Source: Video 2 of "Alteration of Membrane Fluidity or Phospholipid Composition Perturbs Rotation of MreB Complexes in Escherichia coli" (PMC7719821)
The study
The authors film fluorescently tagged parts of the Rod complex, the peptidoglycan-synthesising machinery that includes MreB (bacterial actin) and the membrane protein RodZ, in living Escherichia coli. They test whether membrane phospholipid composition and membrane fluidity influence its behaviour.

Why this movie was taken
It belongs to a set (1A-D) in which MreB-mCherry and sfGFP-RodZ were imaged in the same cells, in wild type (strain RU1184) and in a mutant lacking anionic phospholipids (RU1185). The green colour and file order suggest this is sfGFP-RodZ in wild type, but the file has no caption or label, so channel and genotype are not certain. Single panel, green fluorescence on black. Cells were in log phase on an M9 agarose pad. Images were taken every 10 s; the printed clock, read as min:s, runs from 00:00 to 02:00. No scale bar is visible in the frames shown.

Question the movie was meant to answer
How is the green signal distributed in the cells, and does its position change over time, and if so how?

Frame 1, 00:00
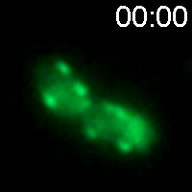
Escherichia coli elongates by inserting new peptidoglycan into its side wall through the Rod complex. Short MreB filaments lie on the inner face of the cytoplasmic membrane, and RodZ, which spans that membrane once, links them to the enzymes RodA and PBP2. In other work these complexes travel around the cell's circumference at roughly tens of nanometres per second, driven by wall synthesis itself, and they avoid the poles, where anionic phospholipids help exclude MreB. The experiment asks whether membrane lipids and fluidity affect where the complex assembles and how it moves. The signal here is probably sfGFP-RodZ in wild type, and 10 s intervals should catch much of that movement.

At the start, two rod-shaped compartments lie end to end, either late in division or just separated. The tagged protein is already clustered: compact foci sit along both side walls, with a weaker haze between them that may be dispersed protein or out-of-focus clusters. The far pole of one compartment and the narrow junction are dim, consistent with a side-wall machine that is not concentrated at this division site. The other compartment carries a broad bright patch toward its outer end, probably several unresolved clusters on the near or far surface. One frame cannot show whether any of them move.

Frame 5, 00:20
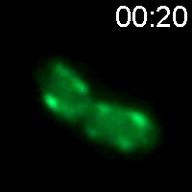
The Rod complexes are redistributing within seconds, but not all at the same pace. In the compartment with the broad patch, the tagged protein draws toward one side wall by 10 s and forms a compact focus there by 20 s. Its brightest part shifts by about a quarter of the cell width, mostly across the short axis. That fits clusters carried around the circumference by wall synthesis, although a small focus change could also sharpen a blurred patch. Along the same wall, an elongated cluster resolves into separate foci; the middle one is gone by 20 s, while one nearer the junction remains. It may have travelled out of the focal plane or come apart.

In the neighbouring compartment, one side-wall focus stays bright while those opposite weaken or lengthen. Bleaching could contribute to the dimming, but not to this uneven pattern. A focus that stays put at the edge need not be immobile: there, circumferential travel runs mostly in depth, and another cluster could replace it.

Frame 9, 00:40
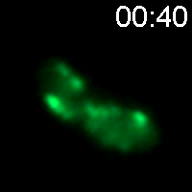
The Rod complexes keep regrouping along the side walls, while the brightest cluster in each compartment persists. In the compartment that had the broad patch, the focus near its outer end stays compact through 40 s, so its earlier sharpening was not a one-frame fluctuation. At published speeds it could have travelled a few hundred nanometres in 20 s. It may be moving in depth at the cell edge, moving slowly, or being replenished by new clusters.

Nearer the junction, the single focus on that wall spreads by 30 s and becomes a patchy band reaching inward by 40 s, as the foci on the opposite wall fade. Clusters are probably crossing the surface in view, but 10 s steps cannot link individual ones.

In the neighbour, the bright focus gains a tail along its wall toward the junction. Circumferential travel would not stretch one cluster lengthwise, so adjacent clusters probably came into view. The haze between its walls dims, perhaps partly from bleaching or refocusing.

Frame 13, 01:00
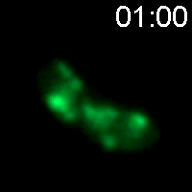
One Rod-complex cluster begins to leave its side wall while another builds up at a wall. In the neighbour, the bright focus stays stretched along its wall at 50 s, then by 60 s is rounder and shifted inward, with a weak bridge toward the fading focus opposite. Its tail has separated into a distinct focus, which supports the earlier reading that the streak held several clusters. The inward shift runs across the short axis, as expected for a cluster rounding the cell edge onto a surface in view, though refocusing could broaden it too.

In the other compartment, the outer-end focus dims slightly but keeps its place; its loss of about 15% matches that of the whole compartment, so bleaching is enough to explain it. On the opposite wall, a faint spot at 50 s becomes a compact focus at the edge by 60 s, while a weaker one farther from the junction has gone. In the paired movie of the same cells, probably MreB, a cluster travels from mid-cell to this same place over these 20 s, so the focus probably arrived by crossing the cell rather than forming there. Near the junction, the patchy band shifts but persists, probably as overlapping clusters.

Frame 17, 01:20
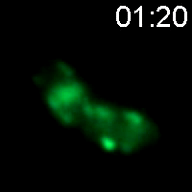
The Rod complexes in the neighbour give the clearest sign so far of transport around the circumference. Their bright cluster leaves the side wall and, by 80 s, its peak is near the cell midline, with the patch reaching toward the opposite wall. The peak moves the same way at each step, almost straight across the short axis, covering about a third of the cell width in 20 s. If the cell is roughly 1 µm wide, that is about 15 nm/s in projection, plausible for complexes driven by wall synthesis. Refocusing alone would not explain this steady displacement, though the broadening may reflect clusters separating or leaving focus.

In the other compartment, the focus on the wall opposite the band brightens steadily in place and becomes the brightest in either compartment, probably as clusters gather or rotate into focus at the edge. Meanwhile the junction band resolves into two weaker clusters, and the outer-end focus stretches, then contracts against its wall, nearer the junction.

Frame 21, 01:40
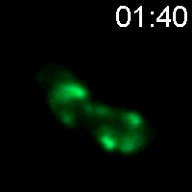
The Rod-complex cluster in the neighbour carries on around the circumference and reaches the opposite side wall, which strengthens the case for directed transport. Its peak moves from near the midline almost to that wall, again covering about a third of the cell width in 20 s, with a slight drift toward the junction. A weaker tail trails back across the cell as the protein along the wall behind it fades. The peak brightens on arrival, probably because clusters overlap in projection at the curved edge. Separate clusters fading and brightening in turn could mimic part of this shift.

In the other compartment, the brightest focus barely moves but lengthens slightly along its wall. Farther toward the outer end, a faint spot on the same wall strengthens as the haze between the walls thins, probably because clusters round the edge there. The junction clusters weaken, as do those near the neighbour's far pole, perhaps by leaving focus or dispersing. Uniform bleaching cannot explain simultaneous gains and losses.

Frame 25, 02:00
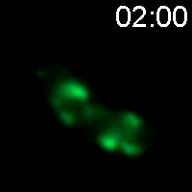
The neighbour's Rod-complex cluster no longer advances in projection. After reaching the opposite wall, its peak holds there through 120 s, while the tail contracts by 110 s and then broadens again as the peak dims. This fits circumferential travel turning into depth at the curved edge, but a real pause is equally possible, so the earlier crossing remains the main evidence for directed movement.

In the other compartment, the spot beside the brightest focus sharpens at the wall by 110 s, supporting the idea that protein was arriving there, then dims and lengthens toward the outer pole by 120 s. The brightest focus stays put but becomes rounder, with haze spreading inward. The junction clusters fade unequally: the one farther from the junction goes first.

Over two minutes, the tagged protein stays mostly in side-wall clusters, with weak poles and junction, and these clusters rearrange within tens of seconds. Total fluorescence has fallen at every 10 s step since the start, to a little over a third, which is mainly what bleaching would do. The loss of haze and faint clusters therefore cannot be read as protein leaving; the shifts in position and the foci that brightened against this decline can be trusted more. The movie alone cannot show how lipids affect this.

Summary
*E. coli* lengthens its side wall through Rod complexes, in which RodZ links membrane-bound MreB filaments to the wall-synthesis enzymes RodA and PBP2. In other work, synthesis itself drives these complexes around the cell. Here the tagged protein, probably sfGFP-RodZ, is clustered from the start in two compartments joined end to end, mostly along the side walls. By 20 s, a broad patch in one compartment has condensed into a focus at its wall, which stays near that place, dimming, to the end. In the neighbour, a cluster stays at one wall until about 50 s, moves inward by 60 s, nears the midline by 80 s and reaches the opposite wall by 100 s, where it remains at 120 s. If the cell is about 1 µm wide, that crossing averages roughly 15 nm/s in projection, close to the mean of 16.5 nm/s for persistently moving MreB filaments (PMC7089770). Meanwhile, another focus appears in the first compartment at 50 s, strengthens to 80 s and then holds while the junction clusters fade. Total fluorescence falls steadily to a little over a third, probably mainly by bleaching.

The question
The movie answers this partly. The signal is unevenly distributed: discrete foci and patches lie mainly along the side walls over a weaker haze, while the far poles and junction are mostly dim (00:00, 00:40, 02:00). Its position does change. The clearest case is the neighbour's cluster, at one wall at 00:40, inward at 01:00 and near the opposite wall at 01:40, moving mostly across the short axis. The paired movie of the same cells, probably MreB-mCherry, shows a cluster making the same crossing, which makes transport more likely than unrelated clusters fading and brightening in turn. Other foci barely shift while they brighten or fade. The 10 s steps, overlapping clusters and a single focal plane still prevent secure tracking. The channel and genotype are not labelled, and one pair of cells cannot show lipid effects.

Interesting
1. Clusters seem to differ in mobility. One crosses the neighbour from 60 to 100 s, while the brightest focus in the other compartment stays put from 60 to 120 s. In the paired movie, a cluster crosses to that site between about 20 and 60 s, so the focus may have arrived and then paused, turned into depth, or been replenished. In other work, bound PBP2 switches between immobile and persistently moving states (PMC7089770). Confidence is moderate for the difference and low for its cause. TIRF imaging every 1–2 s with single-particle tracking, with and without mecillinam to block PBP2, would separate active from stalled complexes.

2. That MreB cluster is bright in mid-cell at 10–30 s, but the tagged protein here does not stand out above the haze at the same place until about 40 s. Clusters may carry different amounts of RodZ, or the haze may hide it. Confidence is low. Simultaneous two-colour TIRF would test whether RodZ joins moving MreB late.

3. The signal beside the junction weakens from 60 to 120 s, by more than the cells as a whole but not much more than the haze. Rod complexes may be leaving new pole regions as division ends, although bleaching or refocusing could explain it. Confidence is low. Longer z-stacks with labelled FtsZ and a membrane dye, corrected for bleaching, would test this.

